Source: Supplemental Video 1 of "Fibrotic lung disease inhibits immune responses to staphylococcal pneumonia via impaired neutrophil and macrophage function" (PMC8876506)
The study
The authors give mice bleomycin to cause lung fibrosis, or saline as the non-fibrotic control, and test how neutrophils and macrophages from these mice respond to bacteria (MRSA) and bacterial-type signals.

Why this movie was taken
It is the saline control of an under-agarose chemotaxis assay. Neutrophils were isolated from the bone marrow of saline-treated C57BL/6J mice (21 days after treatment), stained with CellTracker Red (a whole-cell dye, shown here in grey) and loaded into a well cut in an agarose pad. A separate centre well holds 100 nM WKYMVm, a formyl peptide receptor agonist. The field is the front side of the cell well, the side facing the WKYMVm. Single panel, widefield fluorescence, 10x objective; stated as 3 h at 20 s intervals (some frames in the file may be duplicates). No clock is printed and no structure or gradient direction is labelled in the frames. Scale bar 200 µm.

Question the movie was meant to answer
What do neutrophils from saline-treated mice do on the side of the well facing WKYMVm: do they move, and if so how many, how far and in what direction?

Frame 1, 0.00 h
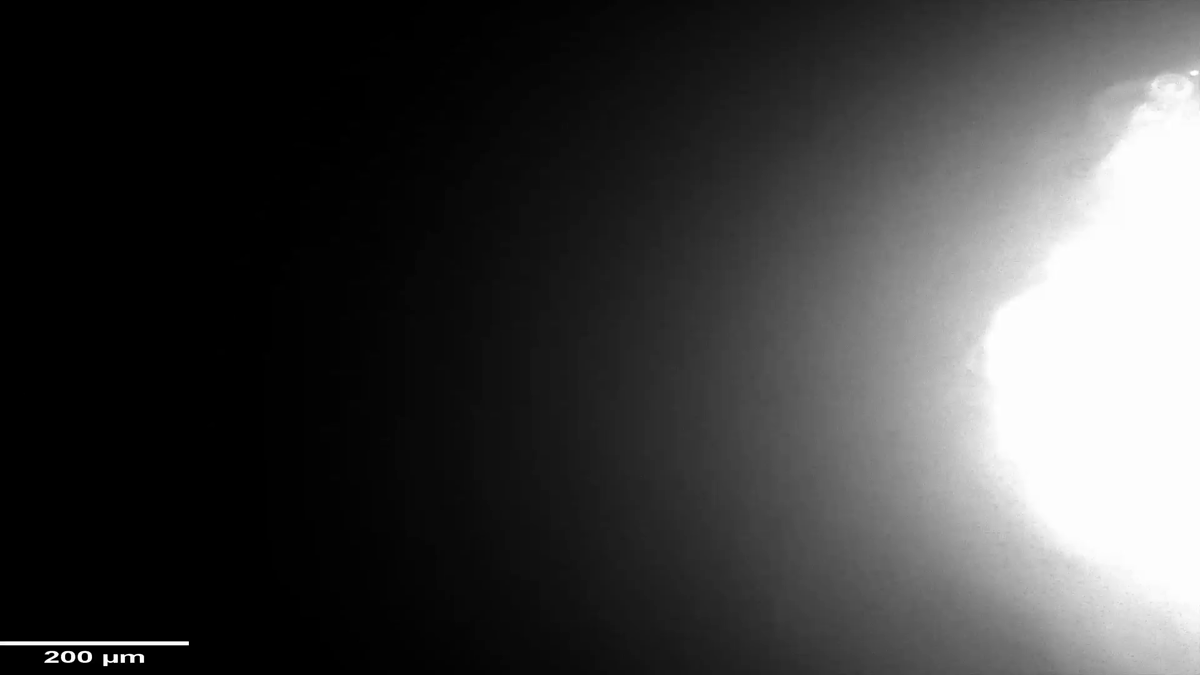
Bone marrow neutrophils from a non-fibrotic mouse are packed in their well and have not yet visibly entered the gap beneath the agarose. WKYMVm diffusing from the centre well should build a gradient that is highest on the far side of the open agarose; no direction is marked, so I infer this from the field being the well's front side. In other work, neutrophils sense this peptide through formyl peptide receptors, the Gi-coupled receptors that also detect bacterial and mitochondrial N-formyl peptides. A cell receiving more signal on one side builds Rac-driven actin there and contracts its rear with RhoA and myosin. It then crawls amoeboid-style, squeezing between gel and floor with little need for strong adhesion. The assay asks how many of these cells leave, how far they go, and whether they head for the peptide.

At this starting point the CellTracker-loaded cells form one saturated mass with a scalloped edge, and no distinct bright cell lies in the gel ahead. Cells and glare both shape that edge, so it cannot be read as the cut agarose wall. The smooth halo beyond it is out-of-focus light from the crowded well, not migrating cells, and it could hide a dim cell near the rim. Neutrophils inside the well may already be polarising, but the saturation conceals it.

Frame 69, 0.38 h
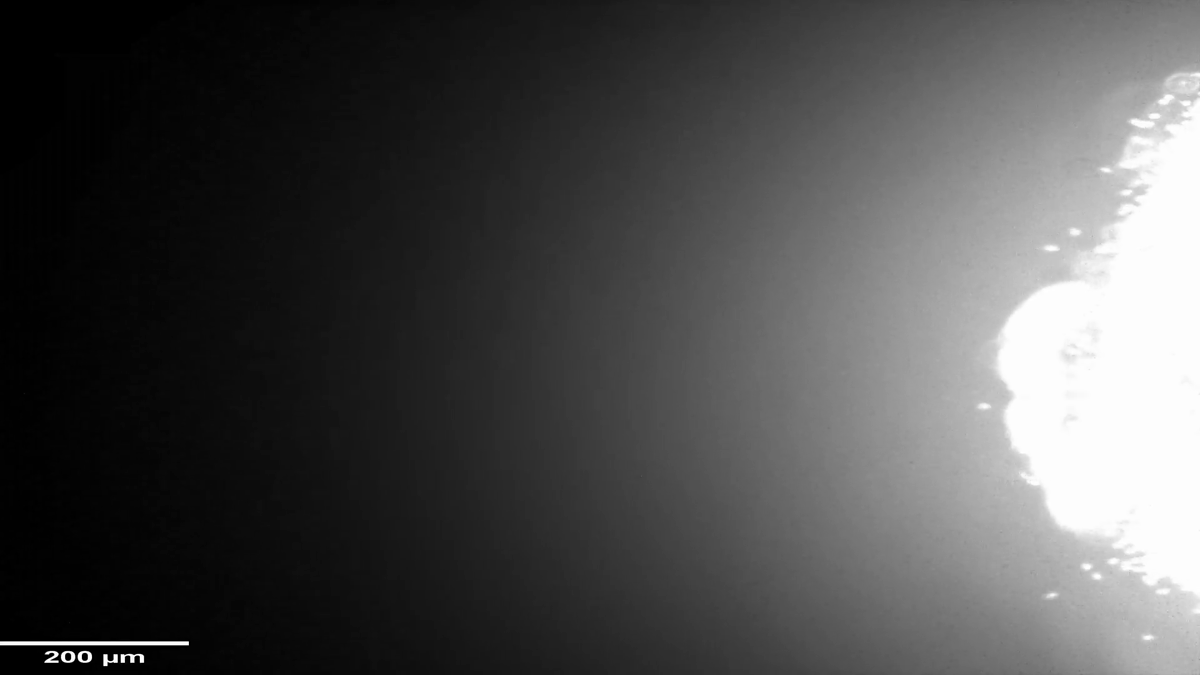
The first neutrophils are separating from the packed population and probably starting to crawl under the agarose. One cell resolves at the upper flank by about 0.15 h but holds its place, so fading glare probably just uncovered it. Another appears beside the lower flank at about 0.25 h and does move outward. By 0.38 h, a few dozen dot the flanks, but only one sits just ahead of the central lobe. Those off the lower flank lie beyond the starting outline, the best evidence so far for real exit. Many on the upper flank lie within the area the glare first covered, so they may only have been uncovered as the mass dimmed or settled into focus.

The lag probably covers settling, polarisation and squeezing under the gel, plus peptide diffusion, which can take an hour or more over millimetres. With cells within roughly 70 µm of the mass, random motility explains this as well as chemotaxis does.

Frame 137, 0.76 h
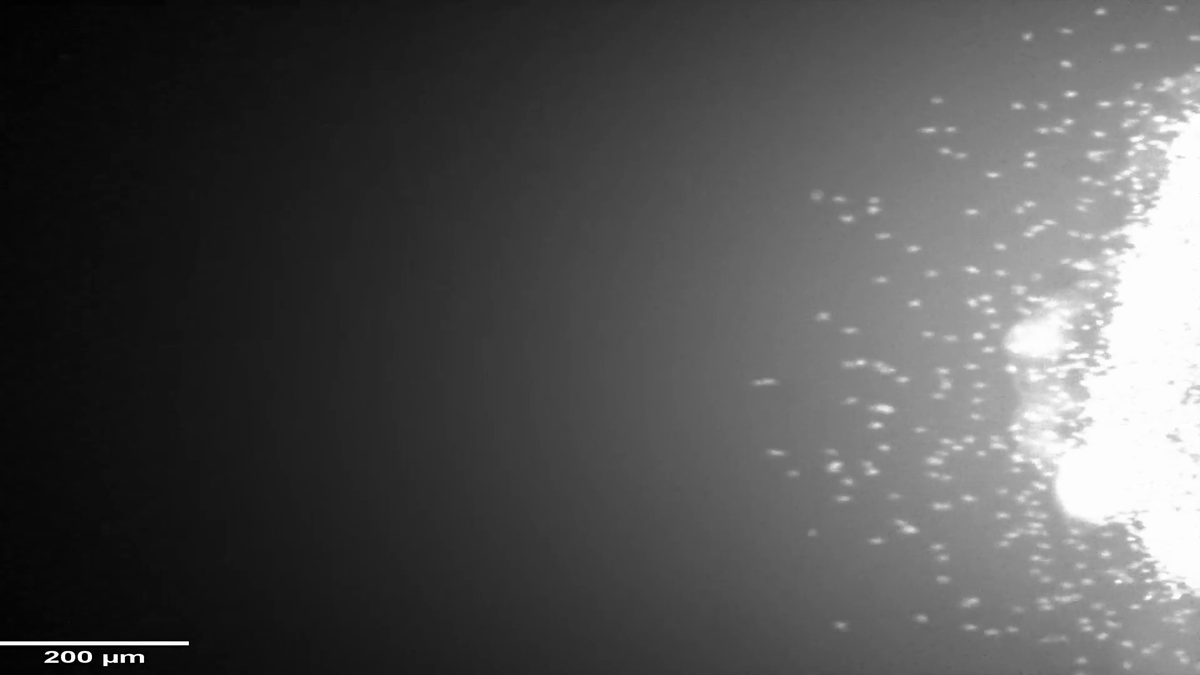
The neutrophils are now leaving in numbers, crawling under the agarose: the few dozen separate cells have become roughly two hundred, fanned out ahead of the well. The foremost cell position moves about 230 µm away from the mass in 23 minutes, or roughly 10 µm/min, and cells that can be followed travel at a median of about 10-11 µm/min. That fits the 10-20 µm/min reported for human neutrophils under agarose [PMC5460230]. Over five-minute stretches more than nine in ten of the followed cells end farther out than they began. Cells keep appearing behind the leaders, so exit is continuing, with density falling toward the front.

This consistent outward run weakens my suggestion that random motility explains the spread equally well, and favours formyl peptide receptor-guided movement. Still, motile cells leaving a crowded source also spread outward, and the side facing away from WKYMVm is not in view. Leukotriene B4 relay between cells could add recruitment, but nothing here reports it.

The central lobe has broken into a residual clump and resolved cells; departure and fading glare probably both contribute.

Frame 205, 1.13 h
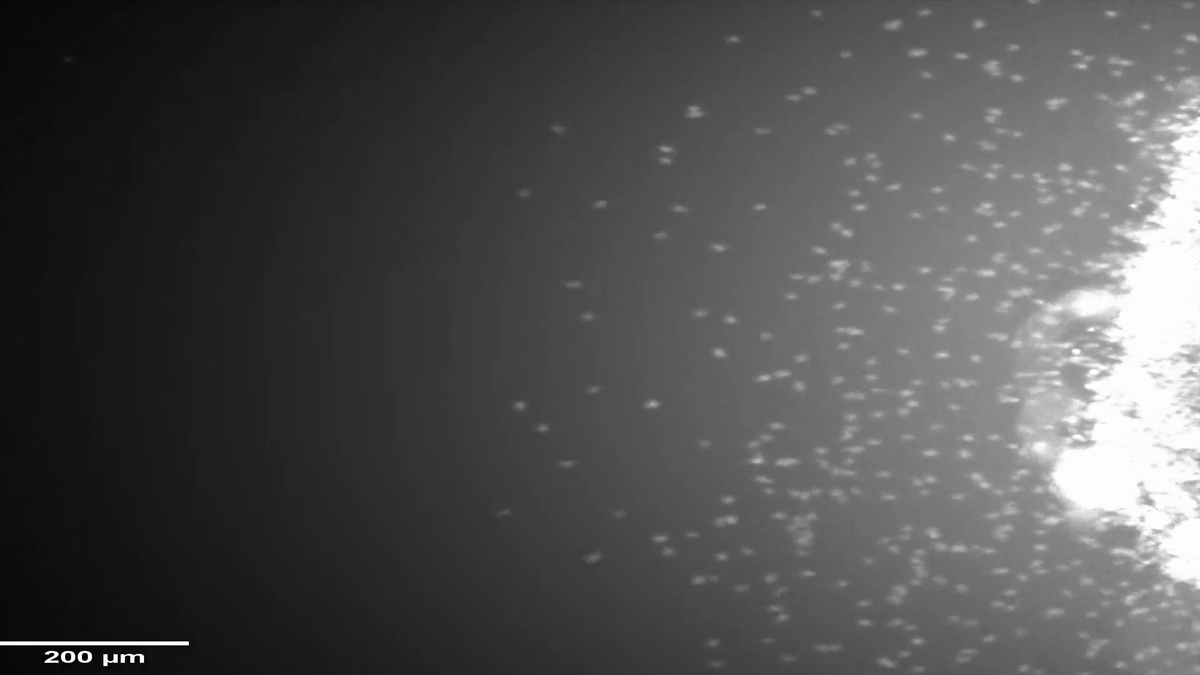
The neutrophil population keeps emptying from the well, and its front advances under the agarose without slowing, although the cells behind the front have begun to wander. The foremost cell position moves about 275 µm farther out in 22 minutes, or roughly 12 µm/min, against about 10 before. It barely advances for the first few minutes, then runs steadily, and different cells take the lead. Cells well ahead of the mass still travel at about 10 µm/min, while those nearer it cover about 7-8. The share of moving cells that end up farther out falls from over 90% to a little over 80%. The front's sustained advance strengthens the case for cells steering by the WKYMVm gradient, but the growing wander means random turning already contributes, and a leader is by definition a cell that has gone straight.

About twenty neutrophils run ahead of a denser belt, which probably reflects earlier exit or faster crawling. Roughly 300 or more separate cells are now out, and gaps are opening in the packed mass, consistent with continued recruitment from it, although fading glare contributes.

The rounded clump on the mass's upper side does not advance and late on slides back toward the mass, so it is probably a passive aggregate. If it shares the cells' fluid, this also argues against outward flow carrying them.

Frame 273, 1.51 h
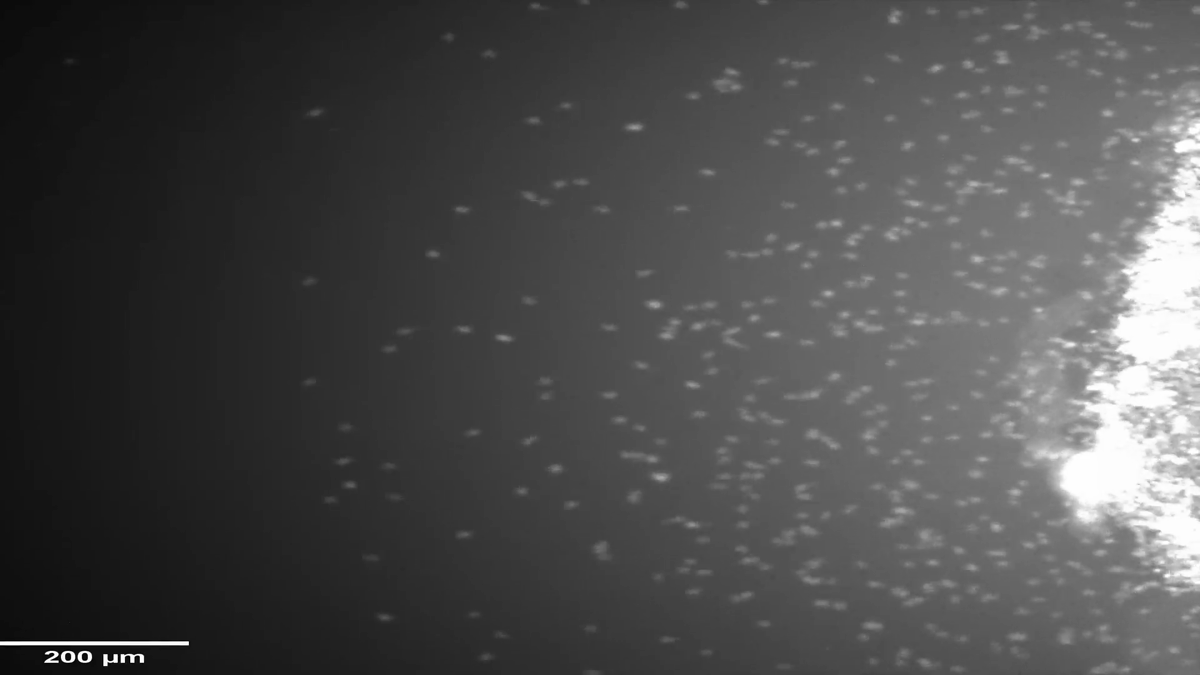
The neutrophils are still streaming out under the agarose, but the front now advances unevenly and outward bias is weakening. One scout runs ahead at about 20 µm/min, taking the foremost position some 265 µm farther out by 1.40 h. It then turns, comes back about 60 µm within four minutes and stalls; leaders lower in the field also stall. Across the population the median speed over five minutes falls to about 6 µm/min and roughly one cell in eight barely moves. About 73% of moving cells still end up farther out, so guidance remains likely but random turning now contributes strongly. Sideways distances are compressed by almost half in this file, so the turning is larger than it looks.

Cells behind are catching up. Separate neutrophils beyond 500 µm or so from the mass rise from about fifteen to more than forty, so progress is now a population shift rather than a few early scouts. The loss of bias might reflect a weaker relative gradient or receptor desensitisation; neither is reported here. In other work neutrophils do stop responding to continuous agonist, but which kinase does this for formyl peptide receptors is disputed [PMC9038224].

Gaps keep widening in the lower part of the packed mass, consistent with continued departure. The upper clump slides into the mass and disappears by about 1.17 h, while a second clump at the lower edge stays put as single cells crawl past.

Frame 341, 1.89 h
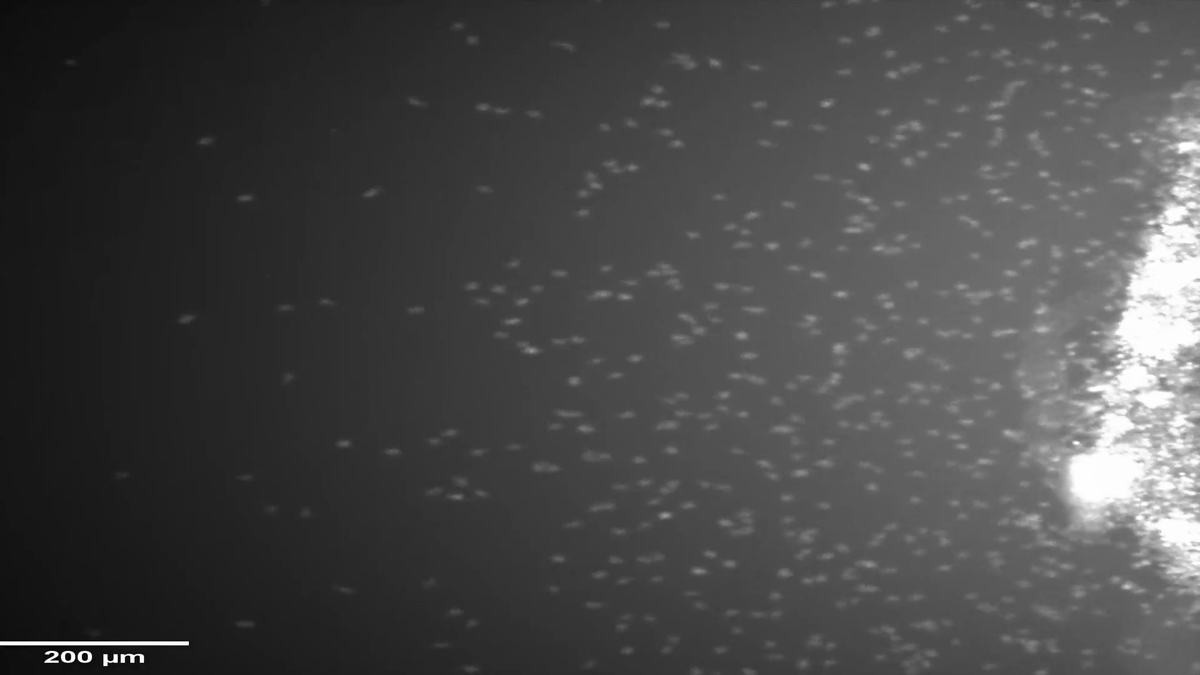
The neutrophils keep advancing as a population, while individual cells move more slowly and in bursts. Cells beyond about 500 µm from the packed mass rise from just over forty to nearly eighty, and the outer quarter of the cells shifts roughly 70 µm farther out. Yet median speed eases to about 5 µm/min, about one cell in six now barely moves, and only about two-thirds of moving cells end up farther out. Near the mass the share at rest is larger, about a quarter. The spread therefore continues on a weakening motor and a weaker bias, which keeps receptor desensitisation or a flattening gradient in play; neither is measured.

The outermost spot stays in place throughout. It lay there, faintly, before any migrant had come near, so it is a stray cell or debris rather than an arrested leader. The scout that stalled earlier still wanders without net progress. Other cells take the front about 125 µm farther in the first eight minutes, barely extend it for the next several, then lower-side cells bring the gain to about 200 µm overall. That fits crawling broken by pauses and turns, probably as cells rebuild their leading actin.

Neutrophils still populate the zone beside the mass, and more grains resolve within it, consistent with ongoing departure plus fading glare.

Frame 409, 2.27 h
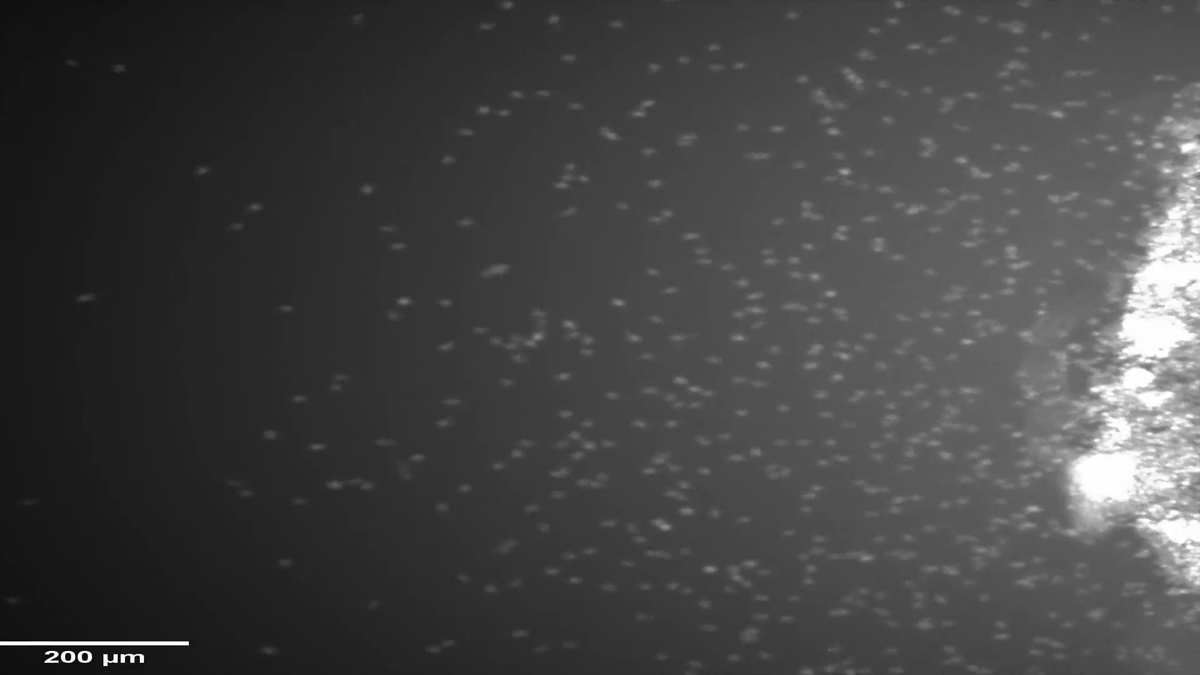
The neutrophils are still pushing outward, but the whole population is losing motility. Median speed over five minutes drops to about 3 µm/min, and about a quarter of the cells now barely move, nearly 40% of those close to the mass but only about 12% of those far out. Cells beyond about 500 µm from the packed mass rise more modestly, from nearly eighty to about a hundred, and the denser belt gains little. A few lower-side cells reach the far limit of view, roughly 1.1 mm out, so front position now underestimates distance and departures could lower the count.

Leaders behave differently. One mid-field leader runs about 150 µm outward by 2.14 h, then drifts back some 45 µm. On the upper side most cells wander in place, but one that enters from the field's edge covers about 150 µm outward before nearly stopping. This fits a persistent but imperfectly guided walk, with reversals probably reflecting a shifting leading edge of actin.

Slowing is strongest near the well, where cells should be farthest from the peptide and include the latest to leave. A gradient flattening there, receptor desensitisation, waning cell condition or repeated illumination could each contribute; none is measured. Cells still populate the zone beside the mass, so the supply is not visibly exhausted.

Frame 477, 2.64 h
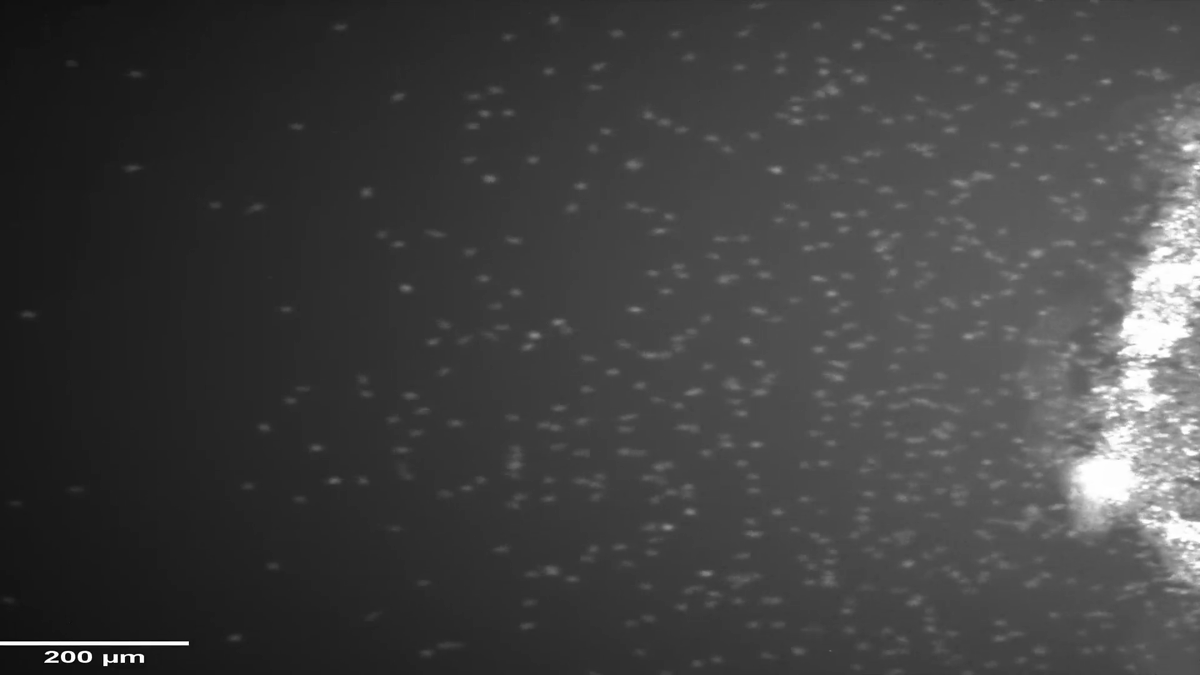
The neutrophils are coming to rest across the whole field, with little net gain outward. Median speed over five minutes falls to about 1.3 µm/min and more than four in ten cells barely move, about half of those close to the mass and a third of those far out. Among the leading cells that can be followed throughout, about seventeen of forty-seven shift less than a cell diameter or so, and one drifts back about 20 µm. Beside them, two leaders still crawl outward by roughly 60-75 µm, one of them slowing sharply near 2.6 h. Counts beyond 500 µm from the packed mass rise only slightly, to perhaps 110, close to counting error. Only about 60% of the cells still moving end up farther out, so guidance has become weak.

Because moving and stationary neutrophils sit side by side, individual cells must also differ, perhaps in receptor desensitisation, adhesion or viability. But the slowing reaches cells at every distance, so a shared cause such as prolonged peptide exposure, a flattened gradient or declining cell condition probably acts too. In other work on surface-bound formyl peptide, neutrophils slow and gather where the peptide is most concentrated [PMC5460230]; that does not obviously explain arrest beside the well.

The zone beside the mass holds about as many cells as before, now mostly still, which suggests exit has largely stalled. The packed mass and the clump barely change, so many cells remain unrecruited.

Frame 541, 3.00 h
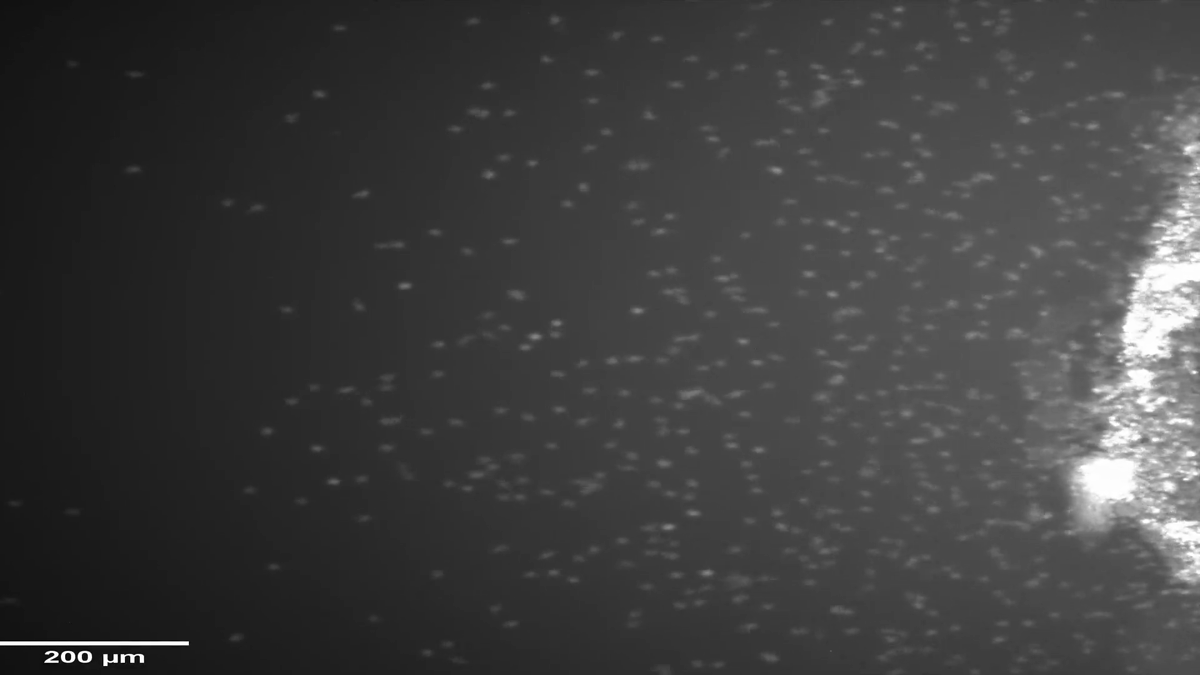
The neutrophil population has largely arrested. Median speed over five minutes is only about 0.6 µm/min, about two-thirds of the cells barely move, and even those still moving usually cover about 3 µm/min against 10-11 at the start. The slowing is general, reaching cells near the mass and far from it. Counts beyond 500 µm from the packed mass stay near 110, within counting error, although one leader disappears at the far limit of view, probably by crawling out. Of about fifty distant cells that can be followed, more than thirty-five hold their places, and another drifts back about 10-15 µm. One upper-side cell is a rare exception: it advances roughly 85 µm by 2.82 h, about 8 µm/min, then nearly stops. The machinery can therefore still run in a few cells, but weak motility and arrest now dominate. Some immobile spots could be dead cells or debris.

Neutrophils still occupy the zone beside the mass in unchanged numbers, and the clump stays put. Over 3 h, hundreds have left and the farthest reached about 1.1 mm. The early outward run, followed cell by cell, supports guidance by WKYMVm. In the companion recording of saline cells on the side facing away, only a couple of dozen at most leave and none passes roughly 200 µm. Crowding alone therefore does not explain the exodus, though the peptide could also raise motility more on this side.

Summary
Neutrophils sense WKYMVm through formyl peptide receptors. In other work, Gi signalling from these receptors builds actin at the front and myosin contraction at the rear, letting cells crawl under agarose; none of this machinery is labelled here. At 0 h the bone marrow neutrophils form a packed mass with no resolved migrants ahead. The first cells that clearly leave appear at about 0.25-0.38 h. By 0.76 h roughly two hundred are out, and the front advances at 10-12 µm/min until about 1.1 h. Behind it the population steadily slows. Median speed over five minutes falls from about 10-11 µm/min at 0.4-0.8 h to 5 at 1.5-1.9 h and 0.6 at 2.6-3.0 h. Over the same time the share of cells barely moving rises from almost none to about two-thirds. Cells more than 500 µm from the mass rise from about fifteen at 1.13 h to nearly eighty at 1.89 h, then level off near 110 by 2.64-3.00 h as cells arrest. Much of the mass remains, although fading glare exaggerates how much it thinned.

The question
Largely answered. The neutrophils do move: from none resolved at 0 h, roughly two hundred separate cells are out by 0.76 h and several hundred by 1.51-3.00 h. Most stay within about 700 µm of the mass, and a few reach about 1.1 mm, the limit of view (2.27 and 3.00 h). Net movement is away from the well, towards the inferred WKYMVm side. Over five-minute stretches more than 90% of moving cells go outward early (0.38-0.76 h), falling to about 60% after 2.3 h. In the companion recording of the side facing away, a couple of dozen saline cells at most leave and none passes about 200 µm, so the response is strongly one-sided. That supports chemotaxis rather than simple spreading from a crowded source, though higher peptide on this side could also raise undirected motility. This movie alone cannot show whether fibrosis changes the response.

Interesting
1. Motility fades across the whole field, first beside the mass and later far out, while a few cells keep running. Receptor desensitisation, a flattened gradient, declining viability or repeated illumination could each do this. I am sure of the arrest, but not of its cause. Cells from bleomycin-treated mice in the companion front-side movie also come to rest, later and less completely, so it is not peculiar to this preparation. Adding fresh peptide late, using a viability dye and imaging at longer intervals would separate these.

2. Distant counts plateau while a packed reserve remains (2.27-3.00 h). The cells already out have mostly stopped, which explains much of the plateau. The reserve may have stopped too, or be immature, damaged or trapped; bone marrow neutrophils vary in maturity. I am moderately sure of the plateau, since cells leave view and counts are approximate. Imaging a fluorescent tracer of similar size would show the gradient, and sorting by CXCR2 or CD101 would test maturity.

3. Exit begins after a lag, then becomes a broad wave. The lag could reflect peptide arrival, settling or squeezing under the gel, and leukotriene B4 relay, known from other work [PMC9038224], might amplify the wave. Glare makes the onset uncertain, and relay is speculative here. Pre-formed gradients and BLT1 blockade would separate these.

